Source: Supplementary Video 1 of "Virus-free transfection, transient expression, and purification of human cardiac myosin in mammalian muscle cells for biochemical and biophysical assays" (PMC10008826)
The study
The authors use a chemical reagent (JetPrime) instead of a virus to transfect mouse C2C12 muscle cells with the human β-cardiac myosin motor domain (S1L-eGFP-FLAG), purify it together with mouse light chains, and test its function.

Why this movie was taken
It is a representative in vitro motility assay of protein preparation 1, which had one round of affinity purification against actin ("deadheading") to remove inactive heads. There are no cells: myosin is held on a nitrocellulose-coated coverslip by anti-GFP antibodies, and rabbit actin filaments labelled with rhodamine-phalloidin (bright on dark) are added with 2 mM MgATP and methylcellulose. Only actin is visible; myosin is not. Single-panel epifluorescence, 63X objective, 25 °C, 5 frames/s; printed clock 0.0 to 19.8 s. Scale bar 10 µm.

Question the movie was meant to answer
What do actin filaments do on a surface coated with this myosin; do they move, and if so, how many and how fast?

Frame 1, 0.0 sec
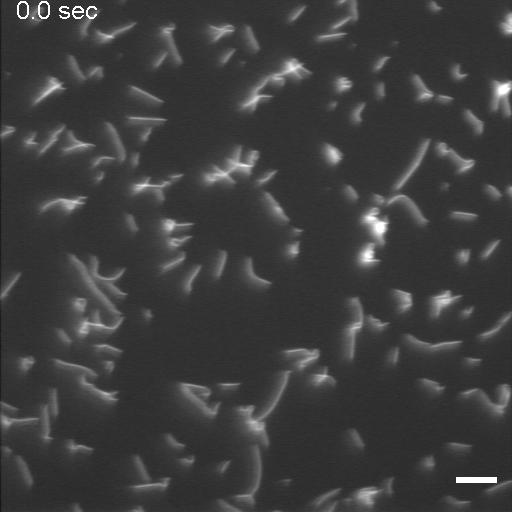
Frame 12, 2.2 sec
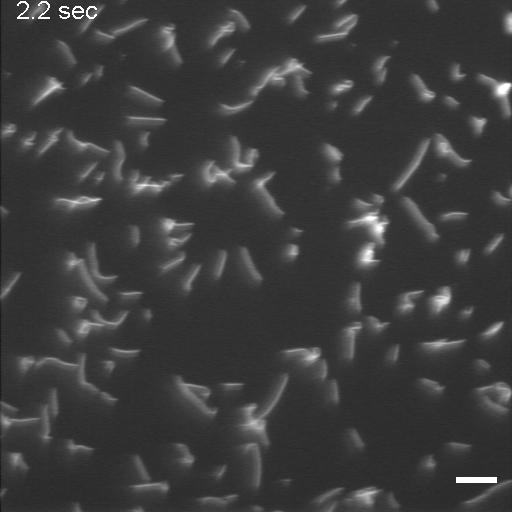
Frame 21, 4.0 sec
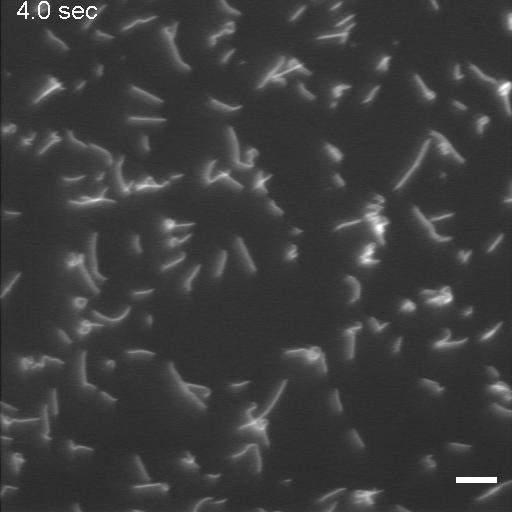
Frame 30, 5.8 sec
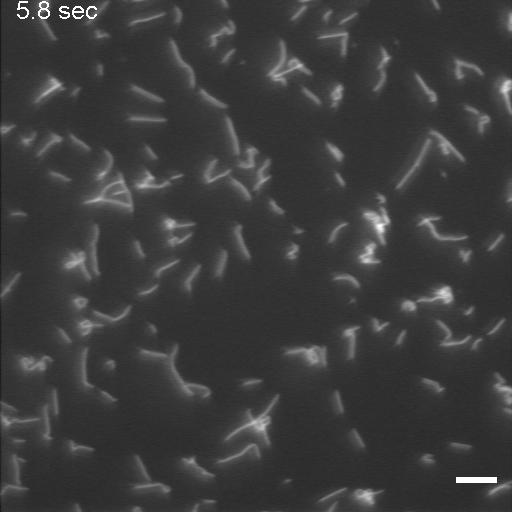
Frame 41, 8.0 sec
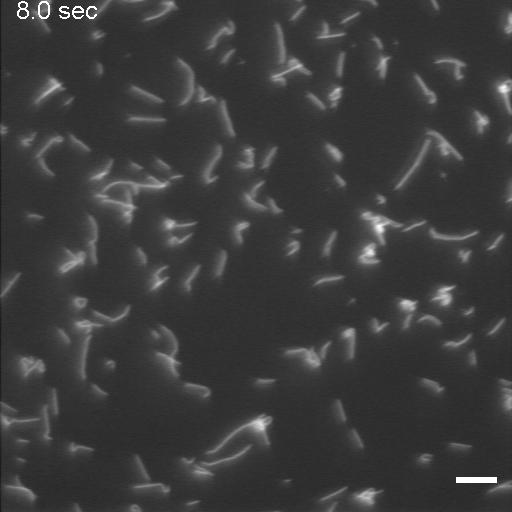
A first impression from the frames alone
Some held filaments start gliding after many seconds of immobility. Seen: filament (a) stays almost in place until about 13 s, then arches over its neighbour and goes on through it by 17.6 s. Filament (b) sits nearly fixed from about 6 s to about 14.6 s, then glides away at roughly 1.5 µm/s until the end. No moving filament clearly strikes (b) before it starts. Inference: some restraints are single, finite-lived bonds that break under the pull of active heads, rather than permanent dead-head attachment. The 35 to 40% that never move within 20 s would then partly be the long tail of a lifetime distribution, and the measured stuck fraction would depend on recording length. Filament (b) might first have been the rear of a longer overlapping filament, so its early history is less certain.

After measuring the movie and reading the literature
Some stuck actin filaments come loose and glide
A minority of actin filaments that sit still on a myosin-coated surface, two of them for about 8 and 12.6 seconds, later come free and glide away, while more than half of the held objects followed did not leave during the recording.

Actin filaments here lie on human cardiac motor fragments; one that does not move is normally counted as stuck. Two filaments were reported to be stuck and then to leave. Both do (2 of 2).

What cannot be tested comes first. Myosin is invisible, no ATP or dead-head series exists, and 20 s is too short for a lifetime distribution. The nature of the restraint is therefore inference.

Filament (a) keeps its place to 0.06 µm for 12 s. Its hooked lower end straightens, the upper tip advances from frame 65-66, and the filament arches through its neighbour. Filament (b) is equally fixed from frame 31 to 70, then glides at 1.5-1.85 µm/s. Steady length and brightness show that each is one filament throughout. Nothing visible touches either at the start, and drift and focus are excluded. The earlier history of (b) is unclear because of overlap.

They are not unique. A loose tracker proposed 28 releases in S1 and 36 in S2. Viewing all of them cut this to about 10 and 12 clear cases, plus (a), which the tracker missed. The remainder are clusters, shape changes or creep, so the pooled rates should not be used as release rates.

Several counts go against the wider explanation. More than half the held objects were still in place after 14.6 s: 31 of 49 in S1, 21 of 36 in S2. The candidate release rate, already an overestimate, falls after 10 s of holding, with one event in 80 s in S1 and one in 41 s in S2. A single lifetime would keep it constant. Numbers are small and tracks are cut by mergers, and (a) itself is a missed late release, but the data lean towards a releasable group plus a persistent one. The reader's statement that some restraints are finite is supported; that they are single bonds broken by pull is untested; that the never-moving filaments are the tail of the same distribution is not supported. A dependence of the motile fraction on recording time is plausible for the releasable group, but the authors' scoring was not reproduced.

The hook in (a) and T145 suggests pushing against a local pin. For straight (b), a stall for lack of active heads remains open.

The paper gives only velocity and motile fraction. Pauses from long-bound heads (PMC5524339) and measured stop times (PMC3812040) are already published. What remains is an ordinary behaviour documented in a new preparation.

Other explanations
1. Too few active heads (stall, no pin): fits straight (b); does not explain the hook of (a). About 0.2 for (b), 0.05 for (a).
2. Contact by another filament: visible gaps at least 1.2 µm (a) and 2.2 µm (b); dim fragments not excluded. About 0.05. Contact was not scored for the other cases; T26 in S2 has filaments gliding beside it.
3. Different filament on top: length and intensity steady. About 0.02.
4. Drift or focus: shift under 0.5 px, focus change seconds earlier. About 0.01.
5. Creep throughout: 0.010 and 0.027 µm/s while held. About 0.02 for these two; but several loose candidates (T53, T117, T125) do creep.
6. Persistent stuck class with a small releasable class: not a rival to the observation, but preferred over the single long-tailed lifetime; about 0.65 against 0.35.

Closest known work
PMC5524339 (opened by search terms), nearest: trace long-bound G680V myosin among skeletal HMM gives long pauses and moving phases. Same: intermittent gliding attributed to a long-bound head. Differs: pins deliberately added, other myosin, and about two-fold faster sliding.
PMC3812040 (opened by search terms): smooth muscle myosin; stop times, run times and motile fraction measured by filament length. Same: stops are finite and timed. Differs: other myosin and stop mechanism.
PMC6494787 (one section read): affinity purification raises motile fraction to about 90% on TMCS. Same: dead heads limit motile fraction. Differs: no dwell times in that section.
PMC9719553 (abstract only): pinned microtubules bend and break.
Left as new: only that it occurs in this human beta-cardiac S1L preparation after deadheading.

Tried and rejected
Pooled release rates (0.038 per s S1, 0.048 S2) are withdrawn as release rates: only about 10 of 28 and 12 of 36 candidates are clear when viewed. A coverage count lost 18 of 49 and 15 of 36 held objects, but includes clusters and objects pulled away. Apparent motile fraction rose with window (S1 small 0.56 at 6 s to 0.68 at 14.6 s; S2 small 0.71 to 0.80), but clearance time and mergers contaminate it. Length test: candidate rate 0.044 (short) against 0.031 (long) per s in S1, 0.058 against 0.038 in S2; same direction but within counting error and affected by candidate quality. One versus two deadheadings: no detectable difference. Literature searches found no release lifetime for dead heads in a cardiac assay.

